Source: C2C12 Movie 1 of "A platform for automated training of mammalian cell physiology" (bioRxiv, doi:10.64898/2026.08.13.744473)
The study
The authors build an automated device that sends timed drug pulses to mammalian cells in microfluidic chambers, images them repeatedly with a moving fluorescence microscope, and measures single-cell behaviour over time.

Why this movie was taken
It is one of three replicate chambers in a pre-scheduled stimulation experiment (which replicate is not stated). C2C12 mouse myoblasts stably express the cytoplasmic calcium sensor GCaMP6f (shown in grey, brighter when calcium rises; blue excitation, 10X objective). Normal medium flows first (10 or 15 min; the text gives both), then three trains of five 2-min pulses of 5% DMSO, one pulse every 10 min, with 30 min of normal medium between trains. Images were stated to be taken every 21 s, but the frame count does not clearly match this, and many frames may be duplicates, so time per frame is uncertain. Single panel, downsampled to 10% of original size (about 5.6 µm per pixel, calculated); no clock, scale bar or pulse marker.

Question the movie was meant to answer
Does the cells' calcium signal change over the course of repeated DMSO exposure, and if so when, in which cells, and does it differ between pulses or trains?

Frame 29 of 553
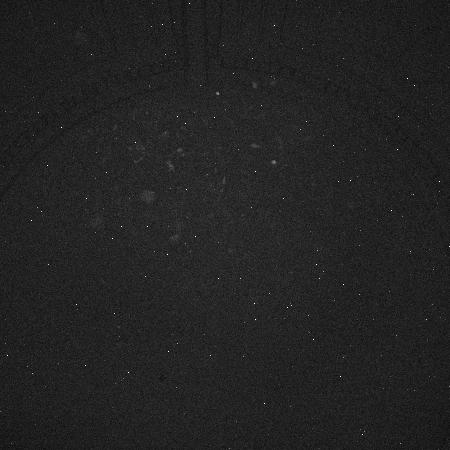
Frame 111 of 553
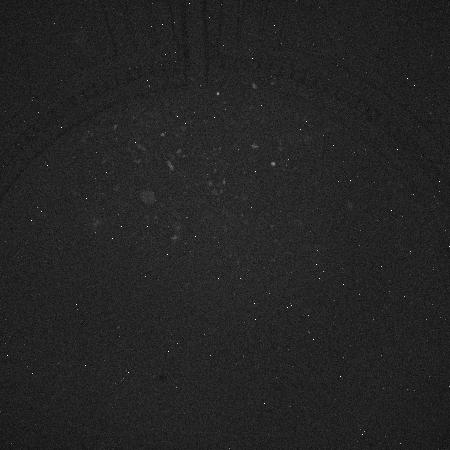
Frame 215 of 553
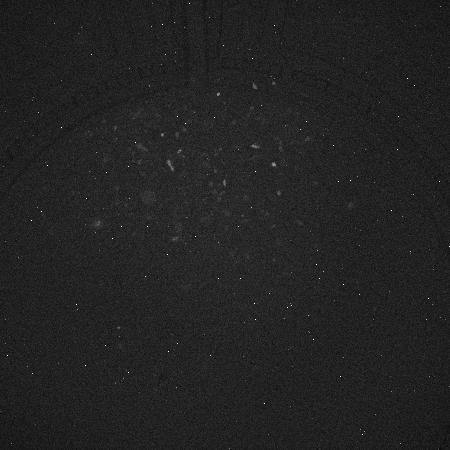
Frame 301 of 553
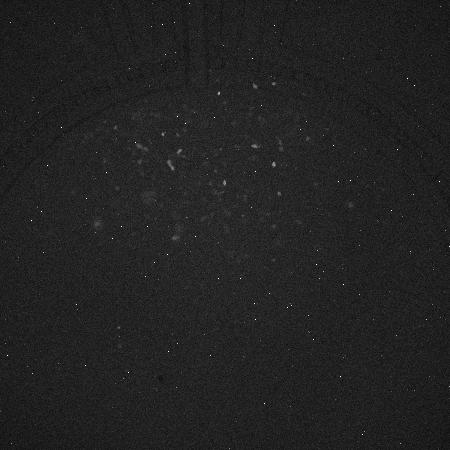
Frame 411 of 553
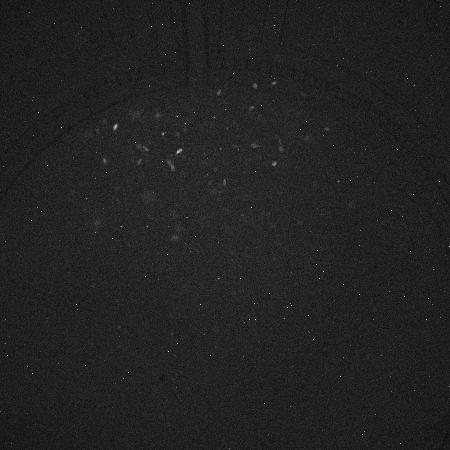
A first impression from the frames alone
The lost cell had rounded up long before it disappeared. The cell that flares at the end of three plateaus and vanishes by 418 is only a faint smudge at its site in frames 1-79. From about 95-111, around the end of the first train, it becomes a compact, brighter spot. It keeps that form through 411 and is gone by 426. Rounding and a raised resting signal therefore precede the loss by roughly 300 frames, well over an hour and a half at 21 s or more per frame. A rounded cell with fewer adhesions and less membrane reserve would be expected to tolerate swelling at DMSO removal poorly. That could explain why this cell alone flares at washout. Long-lasting rounding with repeated washout calcium loads may be an early mark of a cell about to fail. Arrested mitosis, or a loose cell that settled there, would look similar at this resolution.

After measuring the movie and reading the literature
A cell shrank stepwise, flared, then vanished
One muscle-precursor cell contracted from a faint patch to a small bright spot during the first five DMSO pulses, stayed so for about two hours, flared at three late DMSO removals and vanished, but the other 32 compact cells I counted in the three chambers neither flared like this nor disappeared, so compactness did not foretell failure.

First, what went against the idea. If rounding foretold failure at DMSO removal, other compact cells should flare or be lost. Of 33 bright compact cells in the three C2C12 chambers (8, 9, 16), only this one did; the other 32 gave washout signals of at most 32 units against its 112. Of 16 cells that concentrated during the first train, only this one did. Loss in 1/33 compact against 0/244 other cells is no more than chance allows (p = 0.12). In the PC-3 movie, 34 of 159 cells flared at pulse 13, and they were no more compact than the rest (p = 0.60). The first reader's refuting condition, rounded cells passing many washouts without flare or loss, is therefore met. A membrane-integrity dye, a nuclear marker, focus data and gradual DMSO removal are needed and absent.

What is seen, in one cell: a diffuse patch becomes a compact spot on the same footprint. The core is flat before DMSO (3.4, 3.1), then 8, 12, 17, 23 and 27 after pulses 1-5. Plateaus fit better than a ramp, modestly, with flat or falling stretches between pulses. Compaction thus begins at about frame 31, not 95-111. Integrated fluorescence rises about 1.5-fold against 10-fold for the core, so most of the 'raised resting signal' is geometry. Field-wide sharpening is small (1.13-1.14-fold; this cell 1.77), though a loose cell settling into focus is not excluded. The cell then stays compact, is quiet at washouts 6-8, flares at the ends of pulses 9, 10 and 11, and goes from resting brightness at 417 to nothing at 418. In train 1 the slower frame rate could hide a brief flare. Rounding preceded loss by about two hours. Whether it contributed, and whether the cell lysed or detached, is untested.

The paper very probably plots this cell without comment: a Chamber A trace in Fig. 5B with the same spikes, and, by height, the top points at pulses 9-11 in Fig. 6C. If so, washout flares of a failing cell enter the peak-height analysis as DMSO responses. I did not test whether that alters the mean trend; with 693 cells the effect should be small, and the paper's trend appears in all three replicates (Fig. 6D).

Loss on one-step DMSO removal is known as expansion lysis (PMC9546233), and hypotonic stress is known to raise calcium (PMC6755523). What remains is one example of a known kind and a caution about reading ROI means when cells contract.

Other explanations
(1) Loose, already round cell settling into focus: about 15%. Also gives smudge to spot with conserved signal, and flow changes at pulses could push it down in steps. Against: irregular early outline, and field sharpening of only 1.14-fold. Not excluded without z data.
(2) Separate cell drifting in: about 3%. No incoming spot in 10-frame means or in frames 78-133.
(3) Arrested mitosis: about 5%. Compact over 2 h without visible division, onset at pulse 1; no nuclear marker.
(4) Video artefact: very unlikely (about 1%). Hot pixel subtracted; a trace with the same timing appears in the authors' Fig. 5B.
(5) Shear detachment v lysis: cannot be separated. Detachment alone does not explain the two earlier flares.
(6) Coincidence, i.e. a rare failing cell that also happened to be compact: fully compatible with 1/33 v 0/244 (p = 0.12).

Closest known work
Nearest opened: PMC9546233 (passages read). Mesenchymal stem cells in suspension, 5-30% DMSO, one-step return to isotonic buffer; cell count falls by expansion lysis, modelled as random between cells, with osmotic injury called especially damaging on return to isotonic. Same: loss at one-step DMSO removal. Differs: no single-cell imaging, calcium, repeated pulses or shape history.
PMC6755523 (passages read): hypotonic stress releases stored calcium in fibroblasts; pure water rounds cells within 5 min. Differs: no DMSO; rounding follows the stress.
Abstract openings only: PMC10706453 (DMSO gives biphasic calcium mobilisation in astrocytes); PMC7895973 (calcium through membrane wounds).
What is left as new: one worked example of the order contraction, quiet interval, repeated washout flares, loss. No general rule is left.

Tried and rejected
First detector centred this cell on the hot pixel and missed its loss; rebuilt with masking, which then finds the target (loss at 417, washout 112). Compact means core at least 12, rg under 2.9 px and aspect under 1.35 at rest 2; my thresholds, chosen after seeing the target, which is one of the 33. Only 12 of the 33 are as small as rg under 2.3 px, target included. The 16 'compacted' cells use concentration at least 1.4x and core at least 1.3x; several are faint, and two extreme ratios (2.69, 4.2) start near noise. The detector finds 277 cells where the paper scores 693 (Fig. 7), so faint flaring or lost cells could be missed. A weak step in Movie 3 at (249,197), frame 96 (drop 6.8), near noise, was not followed by eye. PC-3 flarers are clustered in x (SD 19 v 82 px), so position, not compactness, may govern that event. Consecutive frames are never identical.

